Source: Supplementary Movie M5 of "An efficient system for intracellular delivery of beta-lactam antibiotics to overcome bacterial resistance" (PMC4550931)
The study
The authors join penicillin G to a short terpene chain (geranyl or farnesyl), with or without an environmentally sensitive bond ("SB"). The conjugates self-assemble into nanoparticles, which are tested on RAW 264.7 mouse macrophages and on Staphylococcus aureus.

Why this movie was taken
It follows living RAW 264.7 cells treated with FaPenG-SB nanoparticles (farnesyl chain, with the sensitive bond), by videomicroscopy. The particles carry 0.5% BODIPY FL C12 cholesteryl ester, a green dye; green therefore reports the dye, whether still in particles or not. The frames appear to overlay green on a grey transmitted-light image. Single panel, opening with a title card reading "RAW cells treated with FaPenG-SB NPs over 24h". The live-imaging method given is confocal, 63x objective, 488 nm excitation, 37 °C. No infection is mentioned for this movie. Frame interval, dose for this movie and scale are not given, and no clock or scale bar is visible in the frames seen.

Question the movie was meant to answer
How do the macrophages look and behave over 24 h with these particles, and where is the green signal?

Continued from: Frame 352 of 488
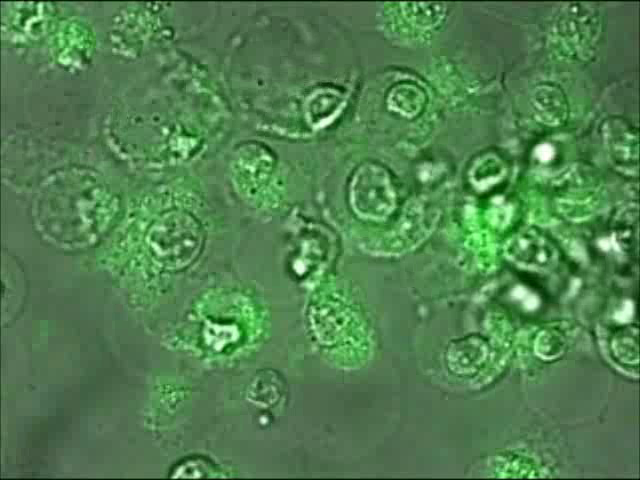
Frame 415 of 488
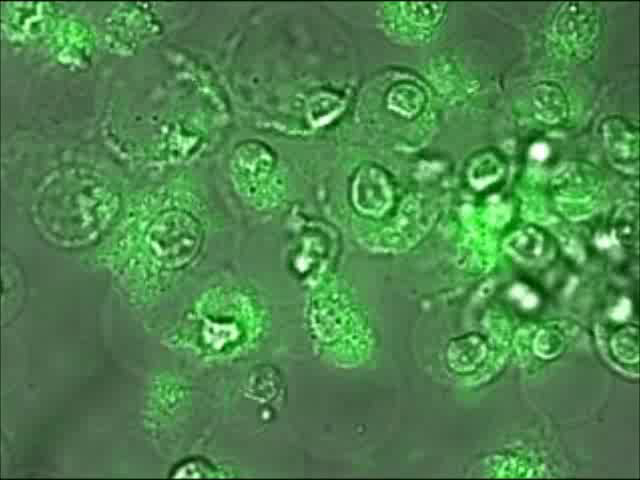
The macrophages now behave as inert remnants. Nuclei and granular bodies hold their positions through the interval, with no ruffling, crawling or fresh blebbing, which supports the earlier reading that ion gradients and cortical tension are gone. Only slow decay continues: the domed cell's ballooned envelope fades and the sharp edge beside its nucleus breaks up, as a torn, unsupported membrane would.

BODIPY nevertheless rises steadily, by roughly 15-25% on the display scale, in remnants across the field, including the elongated cell, cells that died much earlier and the cluster, where part of the signal is saturated. The medium well away from cells stays level, and the cell outlines stay equally sharp, so a general gain rise or a large focus change is unlikely to be the whole cause. Such cells are unlikely to be engulfing anything. The rise probably reflects passive partitioning of the hydrophobic dye into exposed membranes and lipid, or redistribution that relieves quenching. Brightness is therefore a poor measure of uptake by living cells at this stage. Nuclear interiors stay comparatively dye-poor, consistent with a lipid-seeking dye.

Bright clumps drift through the medium and leave without being captured.

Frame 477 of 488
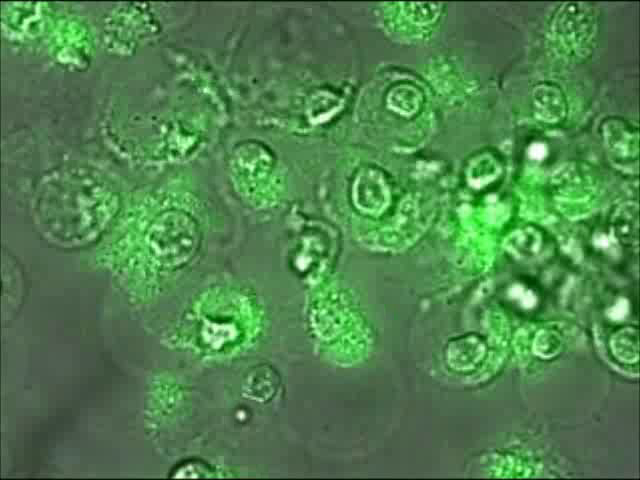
The macrophages remain inert corpses: nuclei, granular bodies and torn envelopes keep their shape and place, with no ruffling, blebbing or crawling. Nuclei stay distinct, so the chromatin has not visibly dissolved. No cell clears the dead either; macrophages normally engulf dying neighbours, but that requires ATP and working actin, and no cell in view still seems capable of it. A small vesicle beside the shrunken granular remnant shifts sideways, then wavers around its new position, as passive drift or a loose tether would allow.

BODIPY keeps its pattern, granular in the remnants and sparse in nuclei, and gains only a few per cent in most of them, so the earlier broad rise has slowed. The dye-rich cluster is too saturated to judge. The medium away from the cells dims over the same time, so the supply of free dye may be running down, or dye may be nearing equilibrium between medium and lipid; bleaching could also contribute. Bright clumps still drift past uncaptured. The dye's retention says nothing about where the penicillin is, and without untreated cells, the deaths cannot be assigned to the particles.

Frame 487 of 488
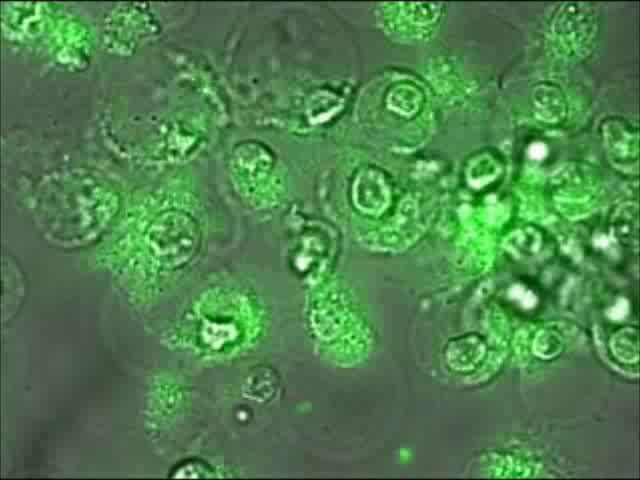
The macrophages end the movie as inert corpses. Nuclei, granular bodies and torn envelopes stay in place, and no cell ruffles, blebs, recovers or clears a neighbour. The pale cell nearest the left edge gains a slightly more beaded upper margin, which could be slow membrane fraying or loose debris settling there.

A BODIPY clump appears against the shrunken granular remnant and is gone from there soon after, when two clumps lie in the open medium. One may be the same clump moved on, but the sampling cannot confirm it. Such brief contact without capture fits drifting aggregates or dye-bearing debris. BODIPY within the corpses barely changes, staying granular and sparse in nuclei, consistent with dye held in residual membranes and lipid.

Overall, this field shows early dye association, then death of nearly every visible macrophage, with blebbing often followed by swelling and lysis. It cannot show whether the particles, light or culture conditions killed them, or where the penicillin went.

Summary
RAW 264.7 macrophages crawl, ruffle and internalise material using actin, and stay intact only while membrane pumps and cortical tension hold. Times are frame numbers. The live part consists of 65 pictures, each held for four or five frames; if they evenly span the titled 24 h, each step is about 22 min. When first seen alive (frame 211), the cells already carried BODIPY as spots over a haze, so entry was not captured. To about frame 233 they kept remodelling edges and vacuoles. One cell shrank and blebbed by frame 241 (about 2.6 h on that assumption), and scattered others followed at 254–263, resembling apoptotic execution. Pale swelling began at the cluster's edge by about 250–258 and was widespread from 271, probably as membranes failed and water entered; in several cells blebbing came first, suggesting secondary necrosis. Most visible cells were dying by 288 (about 7 h). The elongated cell kept its outline past 310 but failed by about 323, and the last spread cell by about 335 (about 11 h). Remnants then stayed inert to 487, while BODIPY rose in many from about 340 to 415, then nearly levelled off, remaining granular and sparse in nuclei.

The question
The movie answers this partly. Macrophage behaviour is clear in this field: cells are motile and mostly intact at frames 211–233, blebbing from 241, swelling and lysing mainly at 258–335, and inert afterwards. Where the dye is seen is also fairly clear: spots and haze in living cells (211), granular remnants with dye-poor nuclei in dead ones (352–487), and drifting clumps in the medium. A haze over the medium jumped at 216 and fell by 258, so cell brightness in between is a poor measure of uptake. The movie does not show engulfment, distinguish endosomes, lysosomes, membranes and lipid droplets, or locate penicillin. The same paper's movies of the farnesyl particle without the sensitive bond and the geranyl particle with it, at 5 h, show mostly spread cells with discrete dye spots and no ballooning. These are different particles under possibly different doses and light, not untreated controls, so the deaths cannot be assigned to particles, light or culture conditions.

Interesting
1. BODIPY rose roughly 15–25% in corpses that could hardly engulf anything (352–415), while medium away from cells stayed level. Hydrophobic dye may partition passively into exposed membranes, or lose self-quenching. I am confident in the rise, and a general gain change is unlikely; the cause is a guess. Test: add dye or particles to pre-killed cells at fixed gain, and photobleach remnants to look for recovery.

2. Death was switch-like but staggered: a weakly loaded cell died by 288, while the dye-bearing elongated cell lasted to about 323. Visible dye load may not predict death, because sensitivity varies or dye misreports drug dose. Confidence is low, from few cells. Test: track single-cell dye and death time, with untreated, empty-particle and unilluminated controls.

3. Blebbing preceded ballooning in several cells, but cells at the cluster's edge swelled without visible blebs. This suggests apoptosis ending in secondary necrosis, which caspase-3 can drive by cleaving DFNA5 (gasdermin E) in other cells [PMC5216131], alongside a more directly lytic route. The sequences are fairly certain within the coarse sampling, the pathways are not. Test: caspase-3 reporter, annexin V and propidium iodide imaging, with caspase inhibitors and knockouts of gasdermins D and E.

